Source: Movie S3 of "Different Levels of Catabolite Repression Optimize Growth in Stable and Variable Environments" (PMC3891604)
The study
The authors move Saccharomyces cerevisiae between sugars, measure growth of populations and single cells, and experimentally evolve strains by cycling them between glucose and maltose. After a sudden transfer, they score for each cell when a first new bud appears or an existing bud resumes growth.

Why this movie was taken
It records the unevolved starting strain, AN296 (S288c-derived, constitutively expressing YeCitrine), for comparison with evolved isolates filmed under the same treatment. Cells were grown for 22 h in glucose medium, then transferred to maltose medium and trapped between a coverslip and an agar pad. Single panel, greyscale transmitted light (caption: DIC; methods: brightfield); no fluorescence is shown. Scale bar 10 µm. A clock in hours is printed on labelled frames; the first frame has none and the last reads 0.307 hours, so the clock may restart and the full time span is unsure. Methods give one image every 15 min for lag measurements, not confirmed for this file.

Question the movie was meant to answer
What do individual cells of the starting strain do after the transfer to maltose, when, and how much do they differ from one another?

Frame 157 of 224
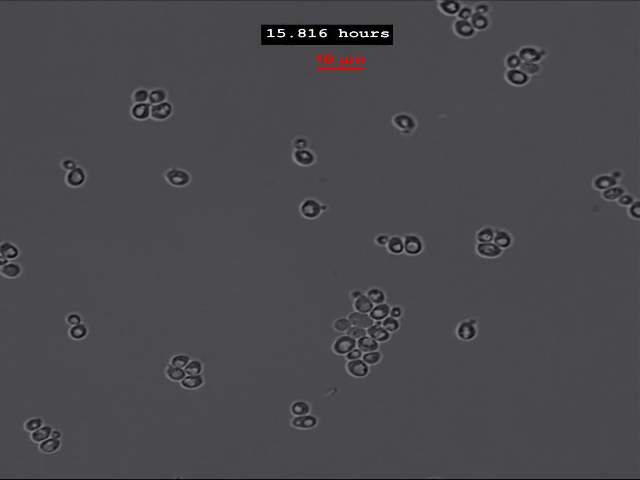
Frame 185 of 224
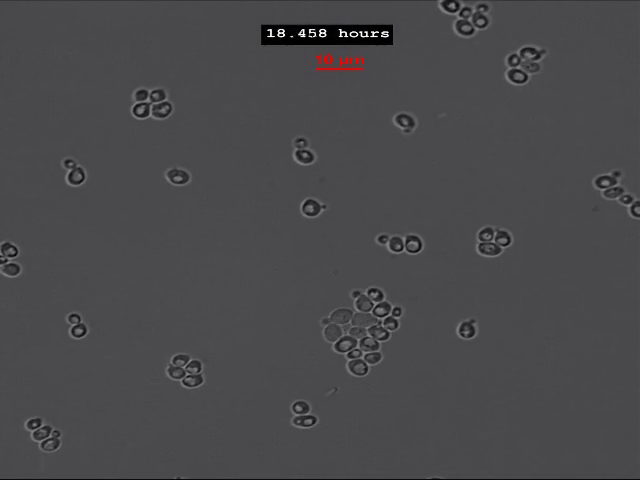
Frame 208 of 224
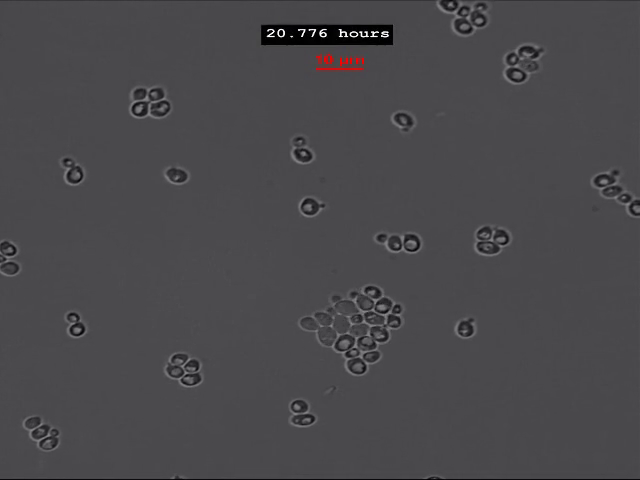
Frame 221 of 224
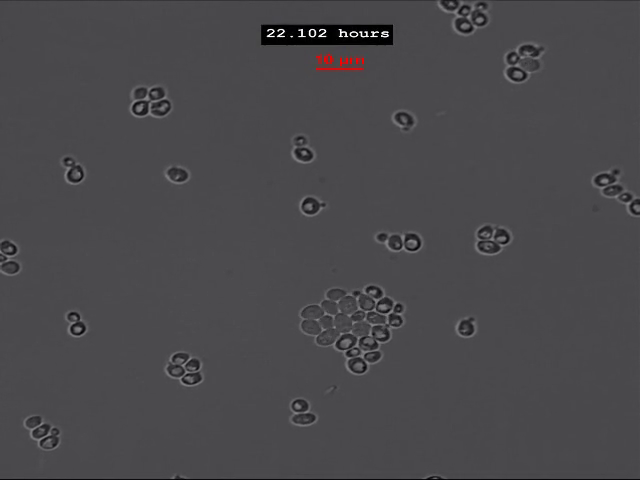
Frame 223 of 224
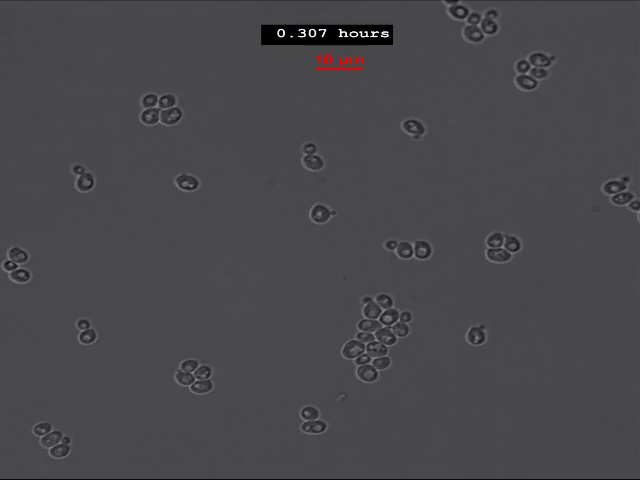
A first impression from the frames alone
The founder abruptly shrinks and darkens while its descendants keep growing. Seen: between about 20.4 and 20.8 h the original larger pale cell loses about a quarter of its outline and becomes sharp and dark like an arrested cell. A small neighbour condenses too, then looks partly paler and fuller by 22.1 h. Other lineage members keep enlarging and budding in the same place. Inference: adaptation may be reversible in one cell, for example by relapse to a starved-like condensed state. Maltose-accelerated death from uncontrolled maltose influx is known in other yeast work and would also give a sudden collapse of an actively transporting cell. Simple lysis fits less well, because the cell becomes denser instead of blank. A mother and attached bud with shared cytoplasm could explain the paired event.

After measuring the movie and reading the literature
A growing yeast cell suddenly shrinks and darkens
Within one 20-minute interval, a yeast cell that had just adapted to maltose lost about a quarter of its outline and turned dark together with a small cell touching it, while its relatives kept growing; one cell of an evolved strain did much the same and then filled out again.

The cause of this event cannot be tested here: there is no focus series, no viability dye and no volume signal, and only two clear events were found.

Most cells of the starting strain sit dark and unchanged for 22 h in maltose. In the large cluster two pale cells resume growth; the upper one enlarges, has a daughter beside it by about 15.5 h, and its lineage spreads. The claim is that this cell later collapses, and it does. Between acquisitions at 20.45 and 20.78 h its outline falls from 344 to 263 px2, 24%, and its interior darkens. A small cell touching it darkens in the same interval, though its shrinkage is not shown. The large cell does not recover by 22.1 h; the small one becomes partly paler. Other lineage members keep budding.

Isolated arrested cells keep their contrast, so this is not a general focus change. Site and neighbours are continuous, so it is not mistaken identity. Arrested neighbours that had been pushed outward moved partly back at the same step. Against the size estimate, untouched neighbours also read 2-7% smaller, so some of the 24% may be how the outline follows the gaps between cells.

In Movie S4, the fast-adapting Isolate 1, one interior cell drops from 379 to 279 px2 in one interval, darkens, and is paired with a small nearby cell that darkens. The large cell then refills to 381 px2 over roughly 1.5 h; the small one stays dark. A control there varies by up to 14%, so the area is less certain than the darkening. The event is thus not confined to the ancestor and is not always fatal: 1 of 2 large cells recovered.

I favour sudden water or turgor loss in crowded cells in 20% maltose (about 55%). That is inference. The main rival is that cells were squeezed upward or tilted (about 30%); S4 and S5 colony centres later pile into layers. Metabolic relapse is less likely (about 10%).

The paper scores only the start of budding, and Figures 3A and S3A plot curves that can only rise; the S3 legend speaks only of poor survival. Other figures were not opened. The nearest published result is that yeast shrink by 25-28% when they become dye-positive at death (PMC8689514). The S3 event alone would be ordinary beside it. What is left as new is one growing cell that makes a similar drop and refills: a lead, not a demonstration.

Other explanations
1. Vertical displacement or tilting out of the compressed layer, about 30%. For: both events are in interior, crowded cells; S4 and S5 colony centres later become multilayered with dark/bright textures; popping up would also relax neighbours; S4 reverses. Against: in S3 both dark cells stay sharp in the same layer without overlap for 1.3 h. Untested: needs a focus series.
2. Death with shrinkage, including maltose-accelerated death: a sub-case of the best explanation for S3 (perhaps half of it). For: matching size; F does not recover by 22.1 h. Against: b partly recovers, S4's large cell recovers, and burst lysis predicts a ghost rather than a denser cell. Untested: needs a dye.
3. Metabolic relapse to the starved state, about 10%. For: same look as arrested cells. Against: abrupt, relatives in the same place keep growing, and it occurs in a fast-growing evolved isolate.
4. Cell exchange or wrong tracking, under 5%: same site and neighbours.
5. Global focus, drift or splice artefact, under 5%: isolated cells unchanged, clock continuous at this step.

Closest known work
Nearest: PMC8689514 (opened, passages). S. cerevisiae on agarose pads shrink by 25-28% when they become propidium-iodide positive. Same: shrinkage of nearly identical size in time-lapse. Differs: stationary-phase cells, reported as death. Left as new: 1 growing cell (S4) that makes a drop of similar size and refills, and 1 newly adapted cell (S3) that drops while its relatives grow.
PMC5662749 (opened, passages): Mal11 can load maltose to dangerous levels and cause self-lysis; cites Postma 1990 on maltose-accelerated death. Differs: lysis, mainly where transport exceeds hydrolysis, not condensation.
PMC11809470 (opened, passages): confined budding yeast gain density under growth-induced pressure. Differs: proportional increase with pressure, not a one-step collapse.
PMC12642563 (not opened; title and opening only): arresters and recoverers after a nutrient downshift.
PMC6857596 (not opened; title and opening only): reversible solidification of starved fission yeast.

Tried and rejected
Watershed areas leaked between cells and were discarded. Global focus change, spliced frames and identity exchange were examined and rejected. That the event is specific to the unevolved strain was rejected by S4 (1 event). Proven death or proven metabolic relapse was rejected for lack of a viability or metabolic signal. A search on compression and buckling gave no paper on buckling of yeast microcolonies.

